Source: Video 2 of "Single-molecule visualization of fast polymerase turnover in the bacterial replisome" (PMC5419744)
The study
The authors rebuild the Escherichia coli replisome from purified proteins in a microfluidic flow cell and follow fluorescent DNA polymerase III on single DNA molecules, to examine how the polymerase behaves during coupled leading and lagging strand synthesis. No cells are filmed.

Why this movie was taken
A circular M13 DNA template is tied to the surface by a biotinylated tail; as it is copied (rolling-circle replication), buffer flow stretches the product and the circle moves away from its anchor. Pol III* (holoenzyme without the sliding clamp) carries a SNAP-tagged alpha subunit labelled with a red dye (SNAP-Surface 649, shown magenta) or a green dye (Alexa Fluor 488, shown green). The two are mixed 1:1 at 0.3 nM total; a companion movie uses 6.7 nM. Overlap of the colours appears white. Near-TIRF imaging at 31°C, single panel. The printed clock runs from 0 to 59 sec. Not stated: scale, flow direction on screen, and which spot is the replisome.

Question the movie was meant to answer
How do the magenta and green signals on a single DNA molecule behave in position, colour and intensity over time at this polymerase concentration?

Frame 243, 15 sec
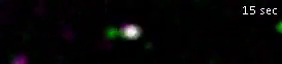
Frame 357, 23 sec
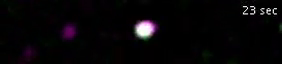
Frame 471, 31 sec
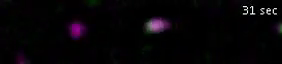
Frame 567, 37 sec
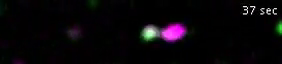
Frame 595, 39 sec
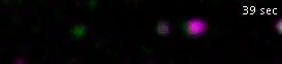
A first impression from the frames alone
New front sites bud from the old front and leave a ladder whose neighbours carry different labels. Seen: the leading signal splits repeatedly (about 14, 31 to 37 and 45 sec), and the site left behind then keeps a nearly fixed spacing. At the end the front four sites read, from the rear, weak Alexa 488, SNAP-Surface 649, Alexa 488, SNAP-Surface 649. Established: in a 1:1 mix a retained fork polymerase would tend to deposit or display one label. Inference: if each site marks where a polymerase was left behind, a label change between neighbours records a polymerase change at the fork between deposits, even when the swap itself is not seen. The alternation could be chance with so few sites, and sites can be recoloured later.

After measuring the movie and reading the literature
Polymerases left along copied DNA, with changing colours
As a reconstituted bacterial replication fork advances, polymerase spots are left on the DNA behind it, but several of these spots later change colour, so the row of alternating colours at the end of the film cannot be read as a record of polymerase swaps at the fork.

What cannot be tested comes first: only two tethers exist as movies, there is no two-colour control without free polymerase and no blinking control, so the cause of colour change behind the fork is inferred.

A circular template is copied while flow stretches the product, so polymerase left on the lagging strand stays behind as a spot. The first reader saw the front split repeatedly and read the alternating colours at the end as a record of swaps at the fork.

Four splits are seen: near frame 90, at 231-245, at 470-600 and after about 690. Later spacing is nearly constant (B-C 76-80 px, C-D 31-33 px), but A-B and D-E grow, the 14 s rung fades, and the last split coincides with the tether apparently coming unstuck. The final order green, magenta, green, magenta is clear for about 4-8 s; chance alone gives such alternation one time in eight.

The record reading fails because labels do not last. Against an empty-tether background, the dominant label changes in 3 of 4 rungs followed in the movie (A, B, C). Stricter evidence of uptake, a label absent and then gained, is found in 1 of those 4: B had no green for about 20 s and then turned green. In Video 1 it is found in 1 of 3, after about 6 s. The paper's kymograph of this molecule runs on after the movie and shows D and E recoloured as well. An immobile off-tether spot also changes colour.

Several measurements go against a strong claim of exchange at every rung. C and A mostly lose magenta, which bleaching of a mixed deposit could give, and the fork often holds more than one Pol III*. B's magenta dimmed but did not vanish. Five of seven rungs show no strict gain. FRAP kymographs show lines behind the front after bleaching, but I cannot assign them to rungs.

The best account is ordinary: Pol III* is left behind, reasoned by the authors to sit at Okazaki ends from the effect of Pol I, and some of these sites then lose or take up polymerase. A later paper in the same assay says polymerases from solution fill gaps behind the fork. Left-behind polymerase and colour exchange are in the source paper and this tether is plotted there; rung labels are not analysed in the passages read. Whether splitting and fork exchange coincide stays open: one split of four shows it directly.

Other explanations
1. Label at deposit is preserved and the ladder records fork swaps (the reader's reading). For: at 231-245 green is left while the front gains magenta; at frame about 90 magenta stays while green leaves. Against: A, B and C change dominant label in the movie, D and E just after it in Fig 4B; g13 fades; p = 0.125. About 5% as a readable record.

2. Dye bleaching, blinking or unequal dye lifetimes at mixed sites. For: C and A only lose magenta; the fork often holds more than one Pol III* (Fig 4F, Fig 4 supp 3B), so mixed deposits are expected; S1's 6 s gap could be a dark state. Against: B green absent 20 s, then present 25 s; pre-assembled spot in Fig 4C does not recover. About 20% as the main cause. This rival also destroys the ladder as a record.

3. Resolution bias. Same-colour neighbours within 10-11 px merge, and D-E is separable before frame 840 only by colour. Against: at frame 899 D-E (26 px) and E-F (40 px) are resolved in any colour. A contributor.

4. Tether sticking and stretching mistaken for budding. For: y shift, lower jitter and common jump at 780-840. Against: no such signature was noted at the first three splits. Part of the last split only.

5. Channel registration, 1.2-1.6 px against gaps of 20-40 px. Rejected as the cause of the ladder.

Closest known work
- PMC5419744 (source; opened). Same: Pol III left behind as rungs, two-colour exchange at the fork, this very molecule plotted. Left as new: only the unpublished count of rung label changes on two tethers.
- PMC6486552 (opened at passages), nearest outside paper, same assay with labelled SSB. It says polymerases bind gaps between Okazaki fragments behind the fork, that Pol III* gives horizontal lines, and that polymerases recruited from solution will have filled gaps. Differs: no two-colour Pol III* rungs.
- PMC5403216 (opened at passages). Pol III* exchange in live E. coli, bound times about 10 s; no ladder.
- PMC11193749 (opened at passages). Autonomous polymerase exchange at a junction in optical tweezers; no replisome ladder.

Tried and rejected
- Ladder as a time record: rejected because dominant labels change.
- My first claim that B went dark and regained magenta: withdrawn, magenta stays above background until frame 605 in a check. My first use of C as evidence of uptake: withdrawn, it only loses magenta.
- Strict gain-from-background test: positive for only 2 of 7 rungs over both movies (B, S1); negative for A, C, g13, S2, S3. D and E were followed alone for only about 4 s inside the movie and neither gained a label there.
- Checking C against the nearby surface spot by cutting rows to 20-36: same result.
- FRAP kymographs as a test of rung recovery: too coarse to assign lines.
- Stoichiometry at the front: not attempted, display saturated.
- Separating D from E by single-channel peaks before frame 840: unreliable; paths were hand drawn.
- Independence of rungs: too few events to test.
- Ten searches (some combined in topic) found nothing closer than the source and PMC6486552; eight were run.

